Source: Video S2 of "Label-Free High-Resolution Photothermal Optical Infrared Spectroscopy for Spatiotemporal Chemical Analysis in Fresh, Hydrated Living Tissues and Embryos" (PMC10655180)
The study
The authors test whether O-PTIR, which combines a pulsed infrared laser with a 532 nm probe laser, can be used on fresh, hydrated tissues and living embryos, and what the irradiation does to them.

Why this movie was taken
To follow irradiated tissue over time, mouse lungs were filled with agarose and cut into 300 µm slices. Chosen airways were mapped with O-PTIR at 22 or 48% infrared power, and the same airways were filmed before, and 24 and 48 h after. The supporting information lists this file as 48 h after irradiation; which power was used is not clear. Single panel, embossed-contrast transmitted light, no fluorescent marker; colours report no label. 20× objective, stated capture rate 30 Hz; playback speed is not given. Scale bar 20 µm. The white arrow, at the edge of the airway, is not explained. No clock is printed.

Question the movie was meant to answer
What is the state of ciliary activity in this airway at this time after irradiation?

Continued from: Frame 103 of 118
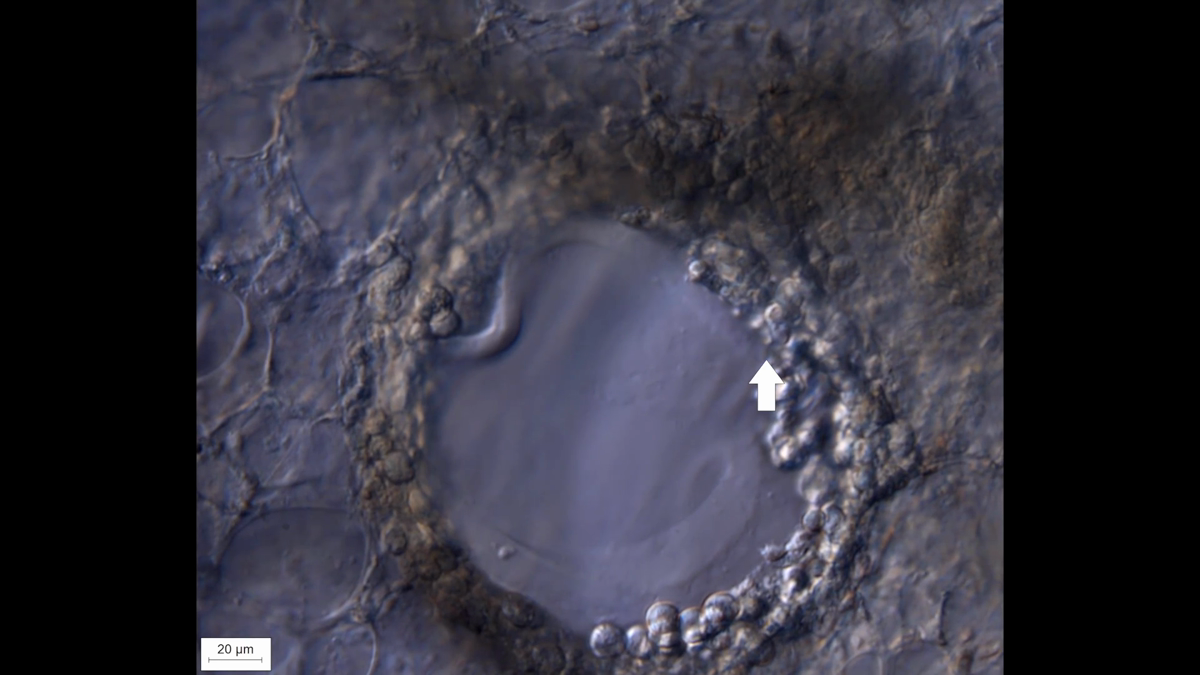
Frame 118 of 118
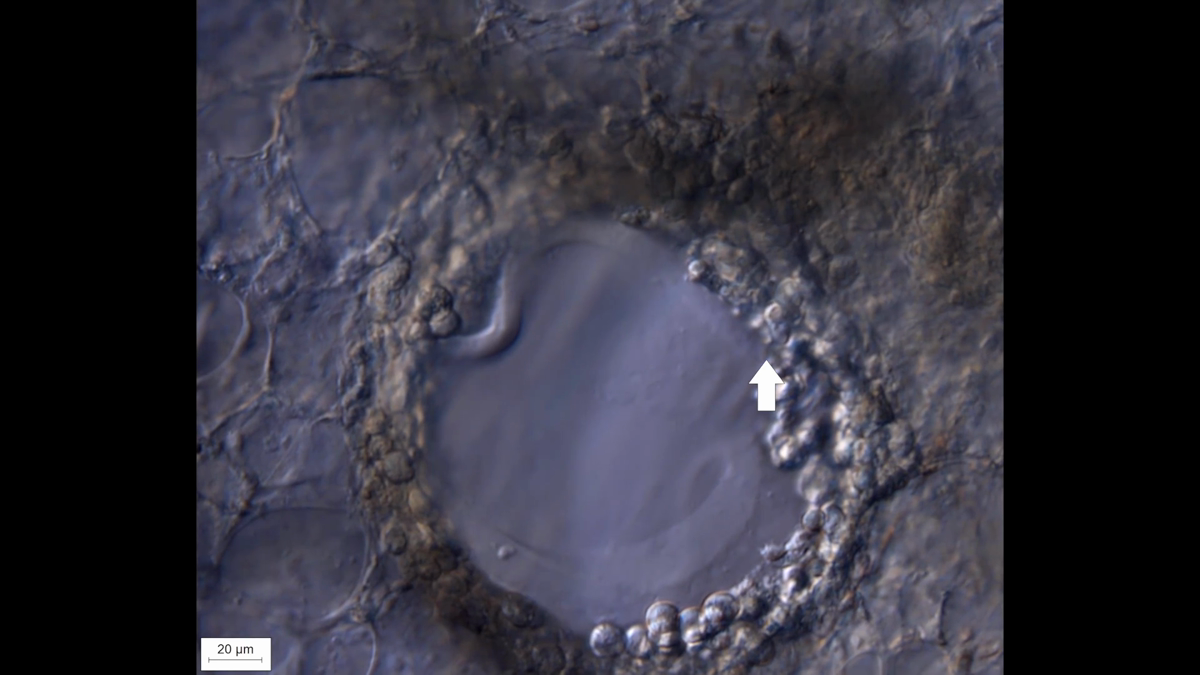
The airway ends as it began, with one small active patch in a quiet, rounded lining. Over this last 0.5 s the cells above the arrow still move about 0.08 µm rms, four times the typical value elsewhere, and no cell detaches. Across about 3.9 s at the stated capture rate their tremor has neither spread nor faded. The airway therefore probably keeps residual ciliary activity 48 h after mapping, confined mainly to a patch about 10–17 µm across at the arrow, which likely marks it. The cilia themselves are not resolved.

Beating at this stage is plausible: human lung slices kept their ciliary beat for about a week before it gradually declined (PMC8891143). Local heating could have injured the quiet stretches by denaturing proteins, weakening junctions or depleting ATP, but slicing, culture or gel could also quieten them. The earlier films of this airway and an unirradiated airway cultured equally long would help separate these; a viability stain would be needed to tell living cells from dead ones.

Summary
In a healthy mouse airway, multiciliated cells use dynein and ATP to bend their cilia, and neighbouring cells coordinate their strokes to clear mucus. Secretory club cells share the lining, and junctions hold the sheet together. In this airway, reportedly 48 h after O-PTIR mapping, that sheet looks disrupted. From frame 1, cells on the arrowed side and lower wall are rounded and bulge into the lumen. They stay attached through frame 118, about 3.9 s at the stated capture rate.

A pair of rounded cells just above the arrow trembles throughout, by about 0.1 µm rms and with swings up to about 0.5 µm, while the rest of the wall stays near 0.02 µm. Active cilia on or beside them are the likeliest cause, although no cilium is resolved. A whole-slice jolt at frames 13–15, a faint 9 Hz shiver shared by the tissue and a slow focus change around frames 15–27 are not cell activity. The lumen specks hold position, probably in residual agarose or mucus, so they say little about flow. The damage probably preceded the recording; its cause, and whether the quiet cells are alive, cannot be read here.

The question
The movie largely answers this. Ciliary activity is probably still present but sparse, confined mainly to a patch about 10–17 µm across at the arrow. The pair moves independently of its neighbours in frames 1–5 and in every later interval, undiminished to the end. Its movement recurs near 5 times per second and again near 15, unlike simple thermal jitter or the shared shiver. Beats faster than 15 Hz would look falsely slow at 30 Hz, so the true beat rate is not known.

Most of the ring shows no independent movement above about 0.03–0.04 µm. Another film of this study, treatment unclear, shows several moving patches by the same measure, so widespread vigorous beating should have been detected where the focus allows. The kymograph's steady bands come from a line near the opposite wall and do not test the arrowed edge. The movie does not show that irradiation reduced beating; that needs the earlier films and an unirradiated control.

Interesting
1. The round cell above the arrow and the mass touching it move together, back and forth along a preferred line. Cilia on one cell may be rocking both. I am fairly confident the motion is local and active, less so that it is ciliary. Filming at 200 frames per second or more with a higher-power objective, then staining acetylated tubulin, would test it. A weaker flutter deeper in the same wall, near 4 per second, may be a second surviving cell; confidence is low.

2. The lower wall's spheres, about 8–15 µm across, stay in a chain instead of floating away and do not tremble. They may be extruding epithelial cells held by remaining junctions or gel, or large club-cell domes. I favour rounded cells, with moderate confidence. Staining for E-cadherin, the club-cell marker CCSP and cleaved caspase-3, plus a viability dye, would separate these.

3. A smooth, curved boundary separates a pocket beside the opposite wall from the lumen, and the kymograph shows it steady throughout. Agarose may have pulled away, leaving fluid, or a fold may lie there. My confidence is low. Fluorescent agarose and free beads would show whether cilia there meet gel or fluid.

